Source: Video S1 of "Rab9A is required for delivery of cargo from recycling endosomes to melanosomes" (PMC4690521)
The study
The authors ask what the small GTPase Rab9A does in pigment cells, using immortal mouse melanocytes that are wild type, depleted of single genes by shRNA, or derived from mouse models of Hermansky-Pudlak syndrome. They examine pigmentation, the location of melanosome and endosome proteins, and the behaviour of labelled compartments in living cells.

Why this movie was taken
It is part of the basic description of Rab9A in wild-type (melan-Ink4a) melanocytes, with no knockdown. Cells were transiently transfected with GFP-tagged wild-type Rab9A and imaged about 48 h later at 37°C and 5% CO2 on an inverted fluorescence microscope. Single panel: green is GFP-Rab9A, overlaid on the grey bright-field image, in which pigmented melanosomes are dark. A white box marks a region of interest; its purpose is not stated. There are 15 frames. The methods give 3–5 min for such recordings in general, but the frame interval and this movie's exact length are not stated. No clock or scale bar is visible in the frames supplied.

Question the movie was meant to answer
Where is GFP-Rab9A in a living melanocyte, what shapes does the labelled material take, and how is it positioned relative to melanosomes over time?

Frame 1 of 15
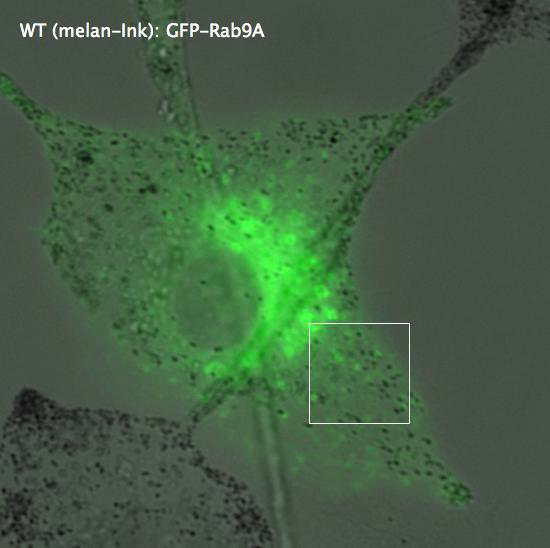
This melanocyte makes melanin in melanosomes, lysosome-related organelles that mature by receiving pigment enzymes such as tyrosinase and TYRP1 from endosomes, then move out toward the dendrites along microtubules and actin. Rab9A is a molecular switch: in other cells its GTP-bound form sits on late endosomes and supports transport to the trans-Golgi network, while a GDP-bound pool is kept soluble by GDI. Whether it also serves the melanosome route is the wider question; here the test is where the tagged protein resides and whether its carriers meet melanosomes.

At the start, Rab9A membranes are concentrated beside one flank of the nucleus, probably around the Golgi and microtubule-organising centre. Blobs and a few ring-like profiles at the edge of this cluster suggest enlarged vacuolar endosomes with Rab9A on their limiting membrane, though overexpression could swell them. Smaller puncta scatter into the outer cytoplasm, including the boxed region, where some lie near pigment granules. The fainter haze probably combines soluble Rab9A with out-of-focus membranes.

Melanosomes are densest at the cell margins and in the processes, and most carry no obvious Rab9A coat. The pigmented neighbour lacks GFP, so it was apparently not transfected. One frame cannot separate contact from chance overlap.

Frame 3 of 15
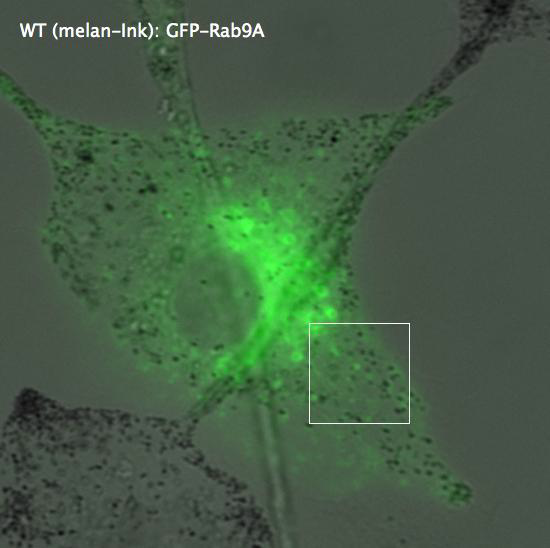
Rab9A endosomes at the edge of the perinuclear cluster are rearranging while the cluster keeps its place beside the nucleus, as expected if motors shuttle individual organelles around a stable microtubule-organising region. The clump next to the boxed area loosens, leaving a distinct round endosome by the intermediate frame that is still there now. Whether it separated or its neighbours moved out of focus is unclear. Below the nucleus, another labelled body shifts toward the cluster in both steps, so it may be under motor-driven inward transport. Several profiles now show a bright rim and dimmer centre, which strengthens the reading of Rab9A on the limiting membrane of vacuolar endosomes.

The peripheral Rab9A endosomes behave in two ways. Several puncta in the box fade or change shape, but two keep their places in all three frames, one among the pigment granules and one beside a granule clump at the edge of the box nearest the nucleus. Most melanosomes nearby also hold position, probably tethered to cortical actin through Rab27a, melanophilin and myosin Va, as known in melanocytes (PMC9120966). Some Rab9A endosomes therefore sit still near pigment granules, although the granules are dense enough here for such closeness to arise by chance. The slight overall dimming is probably bleaching, not Rab9A leaving membranes.

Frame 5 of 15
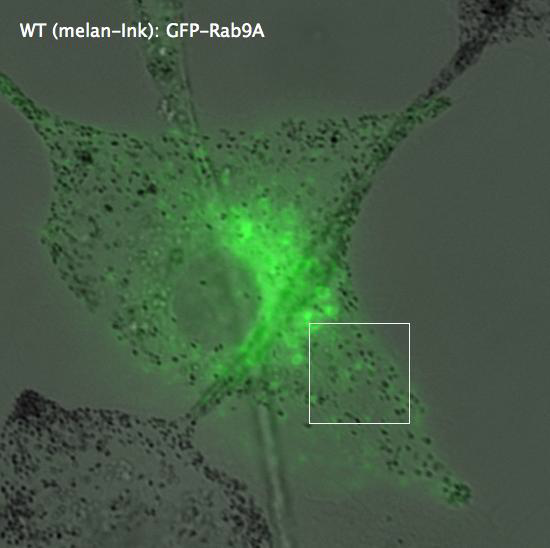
A Rab9A endosome is probably being carried into the perinuclear cluster along the lower edge of the nucleus. The labelled body that had been edging inward gives rise to a compact spot, which lies closer to the cluster in the intermediate frame and touches the cluster's edge now, a last step of about three pigment-granule widths. A dimmer patch stays behind, so a small endosome may have separated from a larger group. Dynein on microtubules would explain the inward direction, but no motor is labelled here.

The vacuolar endosomes beside the boxed area stay in place by contrast. The member nearest the box corner becomes brighter and joins two neighbours as a tight group of three, and the solitary round endosome below them barely moves. Rab9A therefore remains on these membranes across several frames, as expected of resident late endosomes. The brightening could mean docking, a small endosome arriving, or a change in depth; no fusion is resolved.

In the box, both resting puncta still hold their places near the melanosomes, so lingering of Rab9A endosomes near pigment is visible, though contact is not proven. Melanosomes sharpen here and in the untransfected neighbour, so a shift of focus may explain a ring that blurs within the cluster. The overall dimming continues at the same pace and over the whole cell, which fits bleaching.

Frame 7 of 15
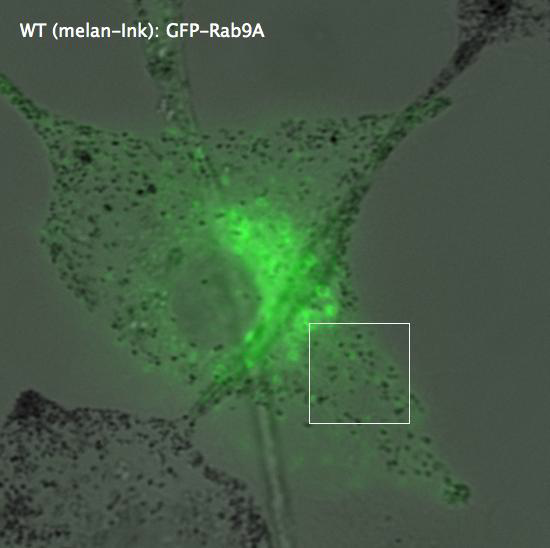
A Rab9A endosome that had rested among the boxed melanosomes now starts to move. It stretches in the intermediate frame and by the current frame has shifted nearly two granule widths to a gap between pigment granules, which themselves scarcely move. This looks like the start of a motor-driven run after a long pause, and it shows that the endosome was not firmly fixed to its stationary pigmented neighbours. The second boxed punctum stays beside its granule clump.

Along the lower nuclear edge, the compact spot that had reached the cluster lies deeper along its margin in the intermediate frame, brightens and then stays. An inward-moving endosome has therefore probably joined the perinuclear population, perhaps beside one already there, since some signal was present at this site before.

The larger vacuoles remain where they were. The two outer ones beside the boxed area keep their places, at least one with a clear bright rim, so they look like long-lived compartments. Their partner nearest the box corner spreads into a less compact patch, so its earlier brightening gives no support for lasting docking or fusion. Melanosomes blur even in the untransfected neighbour, so focus has drifted again, and the fading of the solitary endosome is not evidence that it lost Rab9A.

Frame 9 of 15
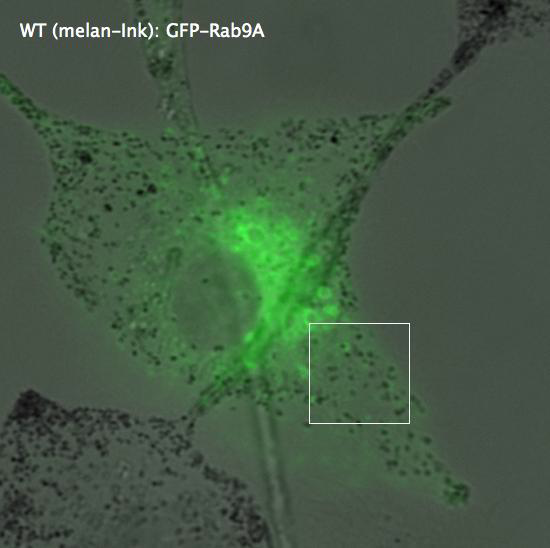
Two Rab9A endosomes are now on the move in different directions, while the larger vacuoles stay beside the nucleus. The boxed endosome continues its run, advancing nearly two more granule widths in the intermediate frame and then almost stopping beside another pigment granule. Its path has a net component toward the cluster, past melanosomes that scarcely move. The bright punctum seen there now is therefore best read as the endosome that had rested in the box, pausing again, and not as a newly arrived carrier. Closeness to a granule does not show docking or cargo delivery.

The solitary endosome below the group of three shifts in the same direction in both steps, away from the cluster and toward the edge of the boxed area, and ends up slightly elongated. Microtubule motors of opposite polarity could produce these inward and outward runs, as expected of late endosomes, although no motor or track is labelled.

At the end of the cluster above the nucleus, the compact bright focus scatters in the intermediate frame and regroups now, next to a clear ring. The ring is probably a vacuole better in focus, with a smaller Rab9A endosome or membrane subdomain beside it; fusion is not resolved. The outer vacuole farther from the box also shows a rim and dim lumen, supporting limiting-membrane residence, while its partner looks more solid.

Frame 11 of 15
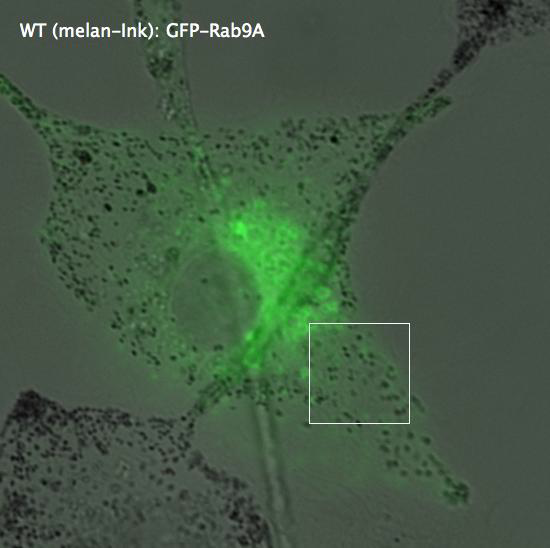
The Rab9A endosome that had been moving outward has stopped at the edge of the boxed area. It is in the same place in both new frames and looks rounder, as if a motor-driven run has given way to a pause or tethering. This stop-and-go behaviour fits a late endosome switching between transport and anchorage.

The endosome that had run past the boxed melanosomes is gone from its last stop in the intermediate frame, while the pigment granules there keep their places. Its stop beside that granule was therefore short, lasting about two frames, with no sign of stable docking; it may have moved on faster than the frames can follow or left the focal plane. The other boxed punctum remains beside its granule clump but weakens by more than the overall bleaching, perhaps by sinking out of focus.

The two outer vacuoles stay put, and the one farther from the box keeps its rim. Beside the box corner, another ring appears in the intermediate frame, then merges into a patch. Above the nucleus, the large vacuole keeps a dim lumen with the bright focus still on its nuclear side, so this pair has lasted several frames. A long-lived vacuole with a closely apposed endosome or a stable rim subdomain would both fit, and neither fusion nor Rab9A release is seen.

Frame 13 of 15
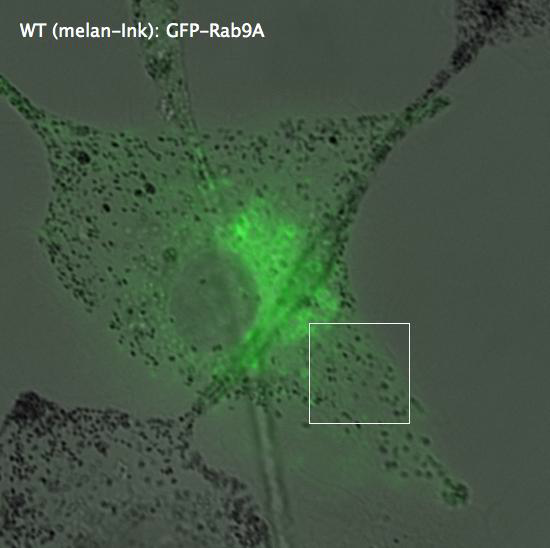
The vacuolar Rab9A endosomes persist beside the nucleus, and their changes are local rearrangements. Above the nucleus, the large vacuole keeps its dim lumen in both frames, while the bright focus beside it goes from compact to two-lobed. The focus could be two small endosomes now resolved from each other, or one changing shape, and Rab9A stays on the membranes. The two outer vacuoles near the box are separate at first and then press together until the gap between them is nearly filled; a shallow dip in signal remains, so this is close packing or overlap, with no proof of fusion.

The endosome paused at the box edge stays at its stopping point with no further run. Its fading keeps pace with the bleaching of the whole cell, so it is probably still parked there with its Rab9A. The endosome that had moved in along the lower nuclear edge also stays in place, which fits a lasting stay in the perinuclear population.

Boxed melanosomes hold their pattern and gain no Rab9A coat. The punctum beside the granule clump is still faintly present, the last of the boxed Rab9A endosomes that can be followed. Stable recruitment of Rab9A to mature pigment granules remains unsupported, although brief contacts could be missed.

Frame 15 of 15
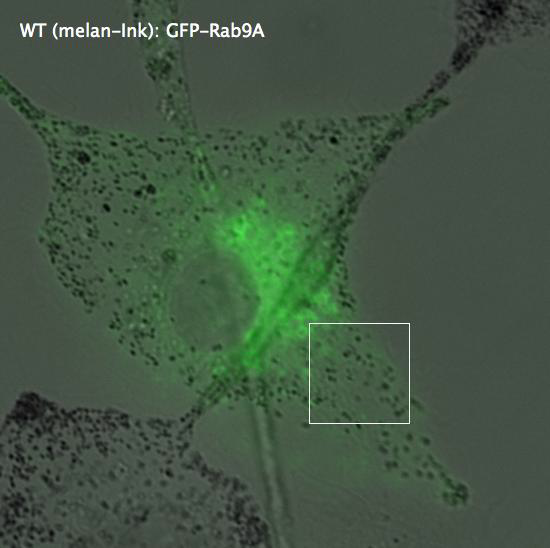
The Rab9A compartment ends the recording where it began, as a population of late-endosome-like vacuoles and smaller bodies crowded beside the nucleus. The two outer vacuoles that had pressed together are distinguishable again in the intermediate frame, one with a rim, and remain so in the last frame. Their brief merging was therefore probably overlap or close packing, not fusion. Above the nucleus, the dim-centred vacuole and the uneven bright focus beside it are both still present, fainter in step with bleaching, so this association outlasts many frames without a resolved fusion.

The endosome parked at the box edge and the one on the lower nuclear margin also hold their positions. Motion here is mostly pausing, with no further clear run in these last frames.

In the boxed area, the punctum beside the granule clump fades away by the last frame, by more than bleaching predicts, so it has left the site, left the focal plane or lost its label. Melanosomes keep their pattern without an obvious Rab9A coat, and no labelled carrier can be followed among them. Dark specks within the bright cluster could be pigment granules or unlabelled lumens, so close encounters may occur there. This movie supports endosomal residence, with melanosome contact possible but cargo delivery untested.

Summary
Rab9A cycles between a soluble GDP-bound pool and a membrane-bound GTP form, which in other cells marks late endosomes serving transport to the Golgi (PMC9988951). In this wild-type melanocyte, the labelled membranes stayed crowded beside one flank of the nucleus from frame 1 to 15 (probably 3–5 min in total; the interval is not stated). Their position suggests a Golgi and microtubule-organising region. Around that stable centre, large vacuoles hardly moved while three smaller endosomes made short runs. One seemed to travel inward along the lower nuclear edge, joined the cluster by frame 6 and stayed. One rested among the boxed melanosomes until frame 6, ran about four granule widths past them with a net inward component, paused in frames 8–9 and was gone in frame 10. A third moved outward between frames 7 and 9 and parked at the box edge to the end. A further boxed punctum stayed beside a granule clump and faded late. The signal over the whole cell fell steadily by about 40–45%, consistent with bleaching, so most gradual fading is not loss of Rab9A. Melanosomes largely held position, probably anchored to actin as known in melanocytes (PMC9120966), and gained no obvious Rab9A coat.

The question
The movie answers it partly. Location is clear: GFP-Rab9A concentrates in a perinuclear cluster in every frame, with scattered puncta outside it (best in frame 1) and a haze of soluble protein or blurred membrane. Shape is fairly clear: blobs, puncta and ring-like vacuoles with Rab9A on the rim (best in frame 9); no tubules are resolved. The relation to melanosomes is the least settled. Two boxed endosomes lingered near stationary granules for at least six and nine frames, and one then ran past several granules (frames 6–9). However, granules are so dense there that the runner came no closer to them than a random spot would. Lingering and passing encounters are therefore seen, but specific contact and cargo delivery are not shown.

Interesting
1. Rab9A vacuoles are large enough to show a dim lumen (frame 9), and one above the nucleus lasts at least from frame 8 to 15 with a bright focus beside it. They may be normal late endosomes or may be swollen by overexpression. The rims are fairly certain, the cause is not. Tagging Rab9A at its own locus and co-labelling LAMP1 or a Rab7 reporter would distinguish these.

2. A Rab9A endosome pauses, runs and pauses again among pigment granules (frames 5–9). The path is fairly certain; whether the pauses are docking on melanosomes is a guess, because chance closeness is just as likely. In other work HPS4, a subunit of BLOC-3, binds GTP-bound Rab9 (PMC7772198), so a functional encounter is plausible. Faster confocal imaging with TYRP1 or PMEL labels, with pause sites compared against shuffled granule positions, would test this.

3. A granule-lined dark band crosses the cluster in line with the neighbour's dendrite and divides the Rab9A signal (frames 1 and 15). It may be that dendrite overlying this cell, in which case its melanosomes would belong to another cell and give false overlap; a fold in this cell is the alternative. The band is clear, its origin only moderately so. A z-stack with a membrane label on the untransfected neighbours would settle it.

